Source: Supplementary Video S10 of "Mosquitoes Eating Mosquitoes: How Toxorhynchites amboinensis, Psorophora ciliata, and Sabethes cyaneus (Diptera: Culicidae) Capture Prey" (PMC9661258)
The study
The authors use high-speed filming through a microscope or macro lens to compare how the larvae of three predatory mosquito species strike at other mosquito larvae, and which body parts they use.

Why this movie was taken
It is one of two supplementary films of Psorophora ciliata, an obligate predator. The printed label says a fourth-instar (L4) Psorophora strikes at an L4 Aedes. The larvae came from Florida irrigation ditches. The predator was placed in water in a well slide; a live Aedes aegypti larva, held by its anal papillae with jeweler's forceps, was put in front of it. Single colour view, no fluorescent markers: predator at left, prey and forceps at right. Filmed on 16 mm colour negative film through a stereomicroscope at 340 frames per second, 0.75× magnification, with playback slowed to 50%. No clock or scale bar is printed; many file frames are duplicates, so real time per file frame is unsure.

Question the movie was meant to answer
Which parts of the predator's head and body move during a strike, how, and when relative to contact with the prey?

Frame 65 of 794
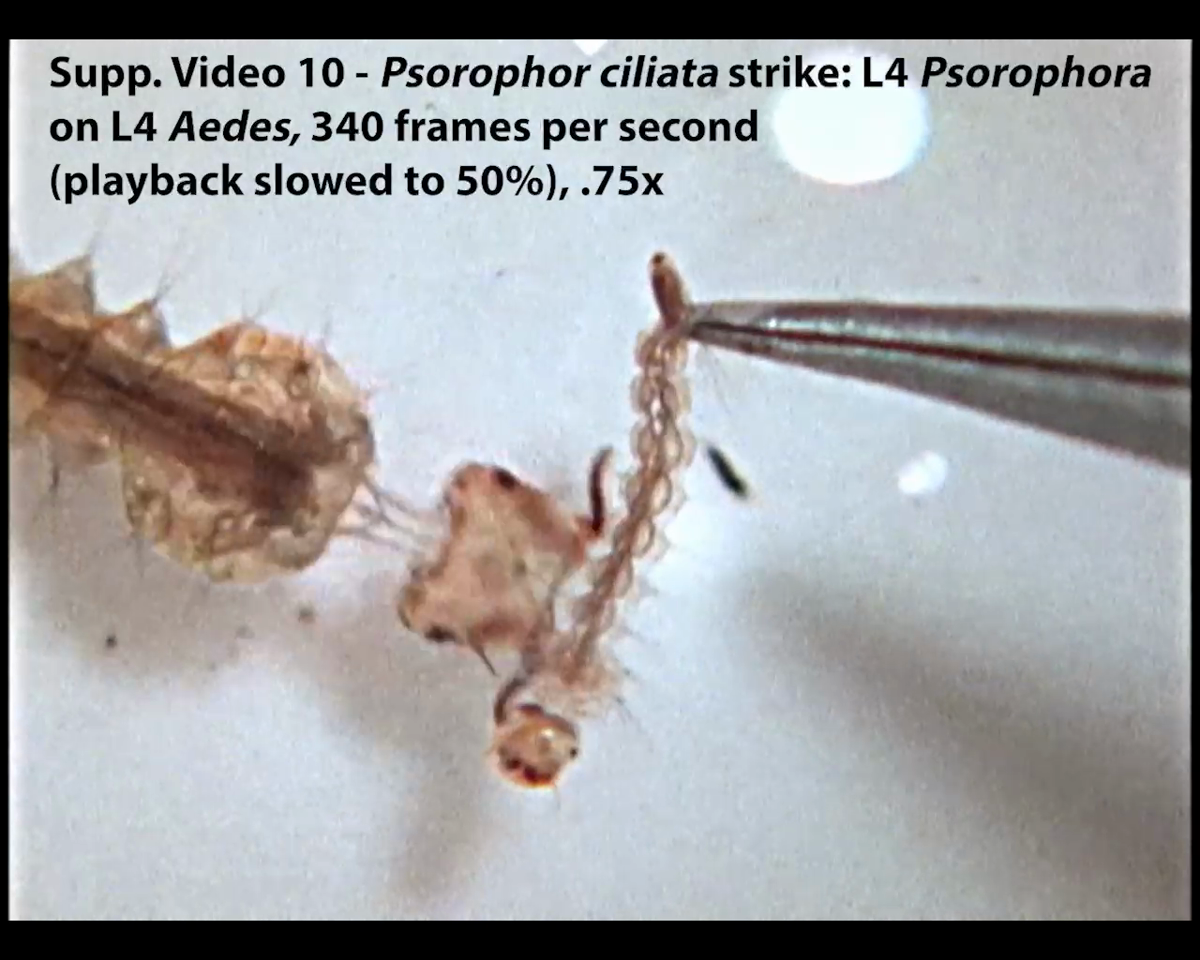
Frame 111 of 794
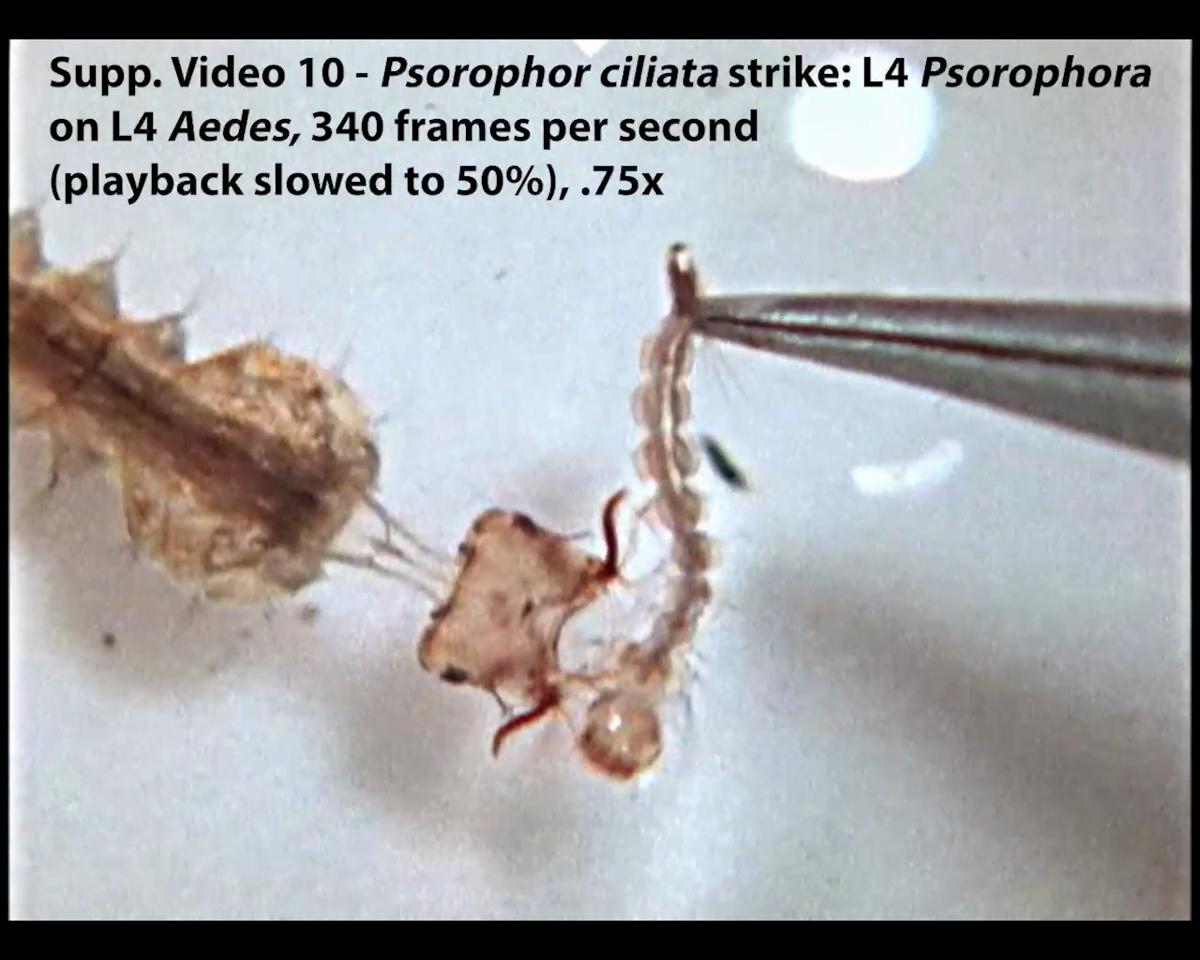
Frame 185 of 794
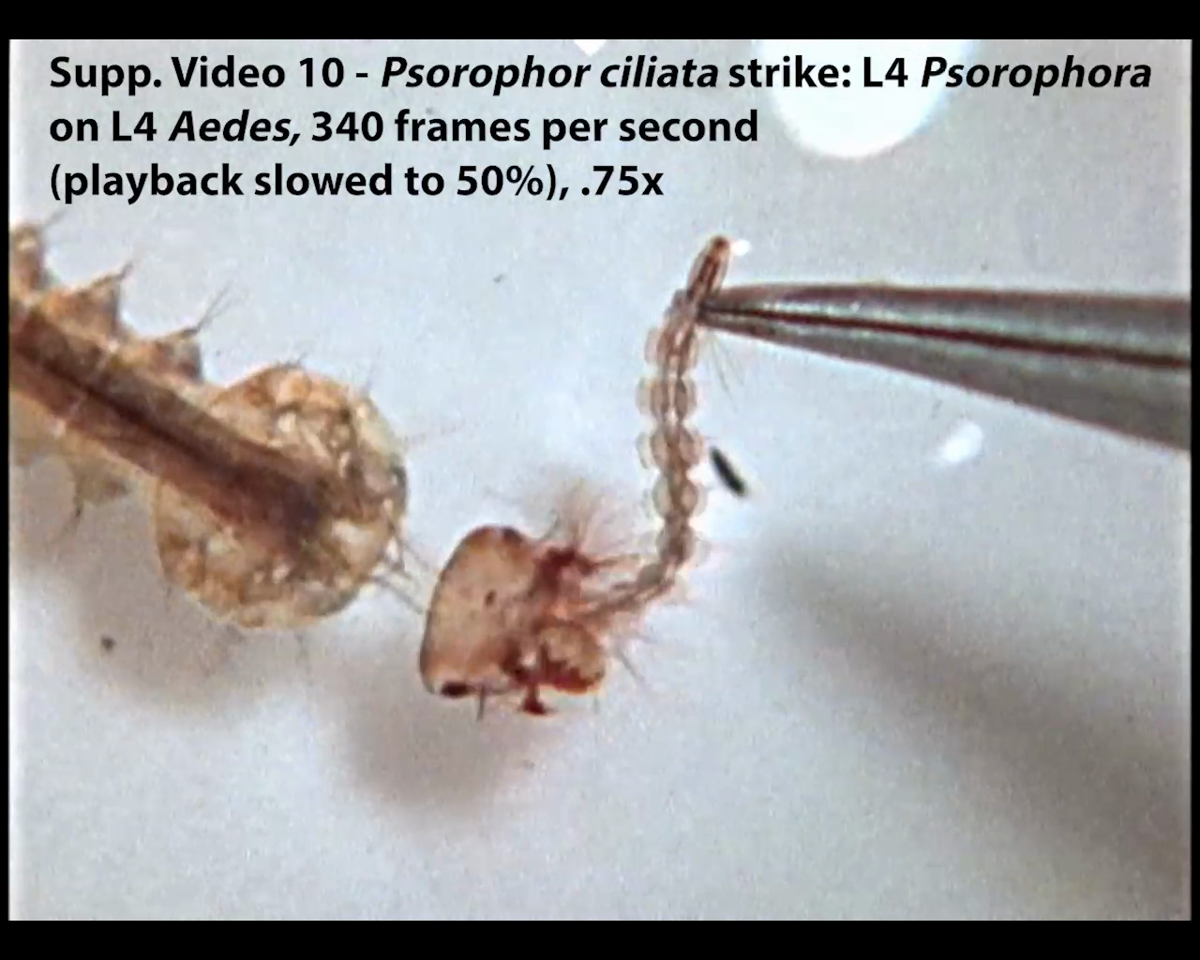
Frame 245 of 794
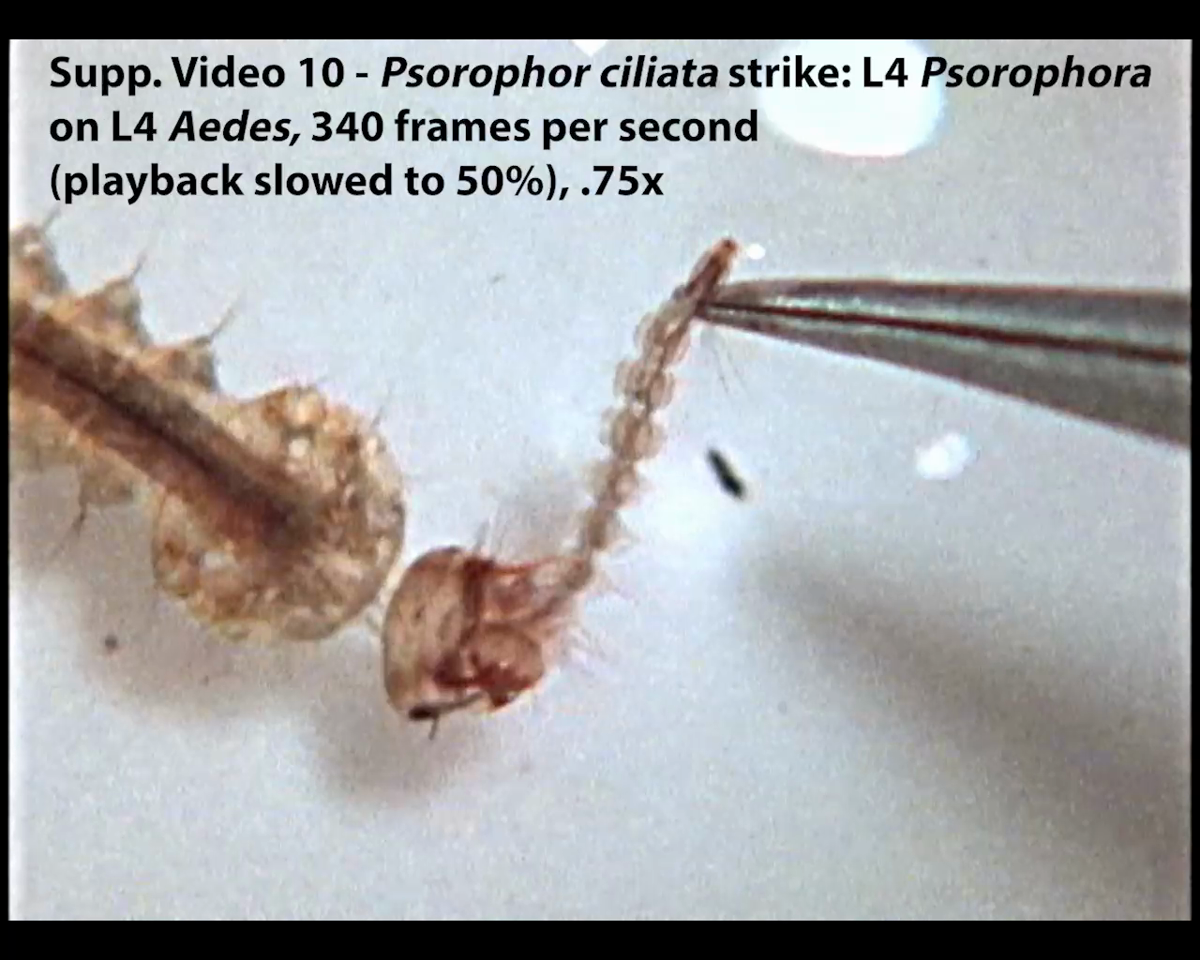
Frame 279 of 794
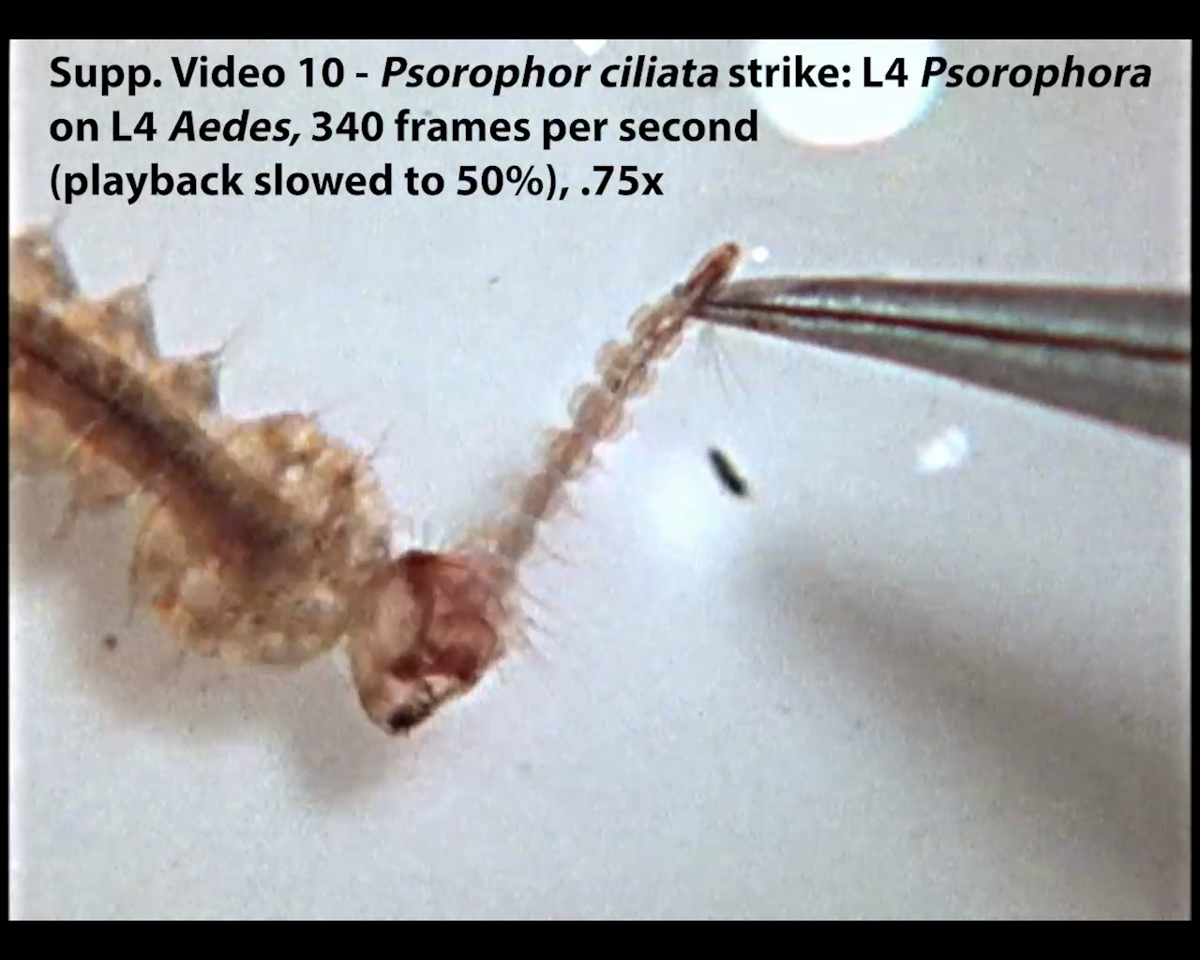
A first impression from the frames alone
The two brushes change from stiff bars to loose fans in sequence, the one by the prey's head first. Seen: both bars are splayed and bundled at 91-114. By 136 the one beside the prey's head has changed while the other is still a bar, which fans by about 159-185 and folds over the prey later. Inference: either each brush is triggered by local contact, or prey loading passively bends one first. A change from coherent rod to separate filaments suggests one structure with two uses, a bar during approach and a net on closing. Glare at 136 hides part of the nearer brush.

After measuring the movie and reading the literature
Mosquito larva's brushes fan out milliseconds apart
As a predatory mosquito larva hits its prey, its two rod-like head brushes loosen into fans, as the authors already describe; in both strikes we could look at, one brush seems to loosen one or two film frames (roughly 3 to 6 thousandths of a second) before the other, but head turning and prey position leave the cause unknown.

The test that would settle the cause, prey presented on the other side or a miss, cannot be run: only two Psorophora strikes exist here, and in both the prey's head lies on the same image side.

The lateral palatal brushes of a Psorophora larva are bundles of stiff setae, one at each front corner of the head. In 2 of 2 strikes both start to lift in the same film image before impact, swing out as dark rods, and loosen into fans. In S10 the upper brush then folds over the prey. The first reader saw this main sequence correctly. The authors report it: open position, flimsy basket, setae folding onto prey. Fig. 6 seems to be made from this very strike.

What the paper does not mention is a left-right order. The file holds each image for about 16 frames with blends between, so the window is only about eight film images of roughly 3 ms. Transects show the brush beside the prey's head losing density first: at block 139 it is at 0.48 of its earlier depth, with two strands visible, while the other is at 0.89; the other reaches 0.57 at 155 and 0.49 at 173. So a lag of one or two film images is probably there in the images, much shorter than the frame list suggests. Not all measures agree: width does not show the lead, and pale strands at both bases by 97-111 may mean fanning starts on both sides earlier, as the Fig. 6d label implies.

In S9 the lower brush again thins one or two images earlier, though by eye both split nearly together. The cause is untested. The head turns in these images, with the eye-to-corner distance on the upper side shrinking from 107 to 35 px and that on the lower hardly changing. Glare and the prey's head lie over the lower brush. At first lift in S10 the lower bar already stands farther out than the upper, which could be view angle or a fixed side lead. In S10 the upper brush fans clear of the prey body, so contact with those setae was not needed in that strike.

I favour a shared opening movement with a small apparent lag from head rotation, loading and sampling. One-sided loosening by contact, and a fixed side order, stay possible. Toxorhynchites S6 and Fig. 5 show rod-to-fan opening too but not order. Five literature searches found nothing on the lag. Overall this is a reported behaviour with an unproven detail.

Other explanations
1. Passive loading: prey pushes the nearer brush apart first (about 15%). For, seen: the lower brush lies against the prey's head at 65-73 and the head swings in at 115-145. Against: it stays a coherent bar through the first contact and through 89-111; the upper fans with no visible load on its outer setae. Test needed: prey on the other side; not available.
2. Local touch reflex on each side (about 5%). For: leading brush is on the prey-head side in 2 of 2. Against: the lag is only 3-6 ms and some fanning may start on both sides by 97-111. Test needed: a miss or reversed prey; not available.
3. Fixed side order (about 10%). For: the same image side leads by depth in 2 of 2, and in S10 it also stands out more at first lift, before contact. Against: n = 2, side confounded with prey position; in S9 both lift together at 199-202.
4. Projection, glare or overlap alone, no true lag (about 5% alone, and part of the best explanation). For: head rotation, overlap, and width measures that show no lower lead. Against: two strands are visible in the lower brush at 139 while the upper is still one bar.

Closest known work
PMC9661258 (opened, the source): nearest paper. Same strike, same bundled-open to fan to fold sequence, both functions; left as new is only a possible 3-6 ms left-right lag in 2 strikes. Linley 1990 (not opened, as cited there) reported Toxorhynchites brushes flipping open and first capturing prey, but not the fan. PMC7693308 (Toxorhynchites review, opened by keyword): mentions seizing with mandibles; the passages returned gave no brush kinematics. PMC3637037 (beetle pupa gin traps; search abstract only, not opened): weak touch closes the adjacent trap, an analogue of local triggering in a different organ and animal. Five searches of the open literature found nothing on unequal brush timing; older closed-access papers were not reachable.

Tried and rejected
Automatic redness-weighted angular width: contaminated for the lower brush by head and prey, showed no lower widening; replaced by mid-bar transects, still hand placed. Frame 136 as full fanning of the nearer brush: rejected, it is a bar splitting in two. 159-185 against 136 as a long delay: rejected, only 1-3 film images. Toxorhynchites S6 and S7 as left-right controls: S6 head is side-on, S7 was looked at only in coarse frames, so neither tests order. Folding order: not measurable.

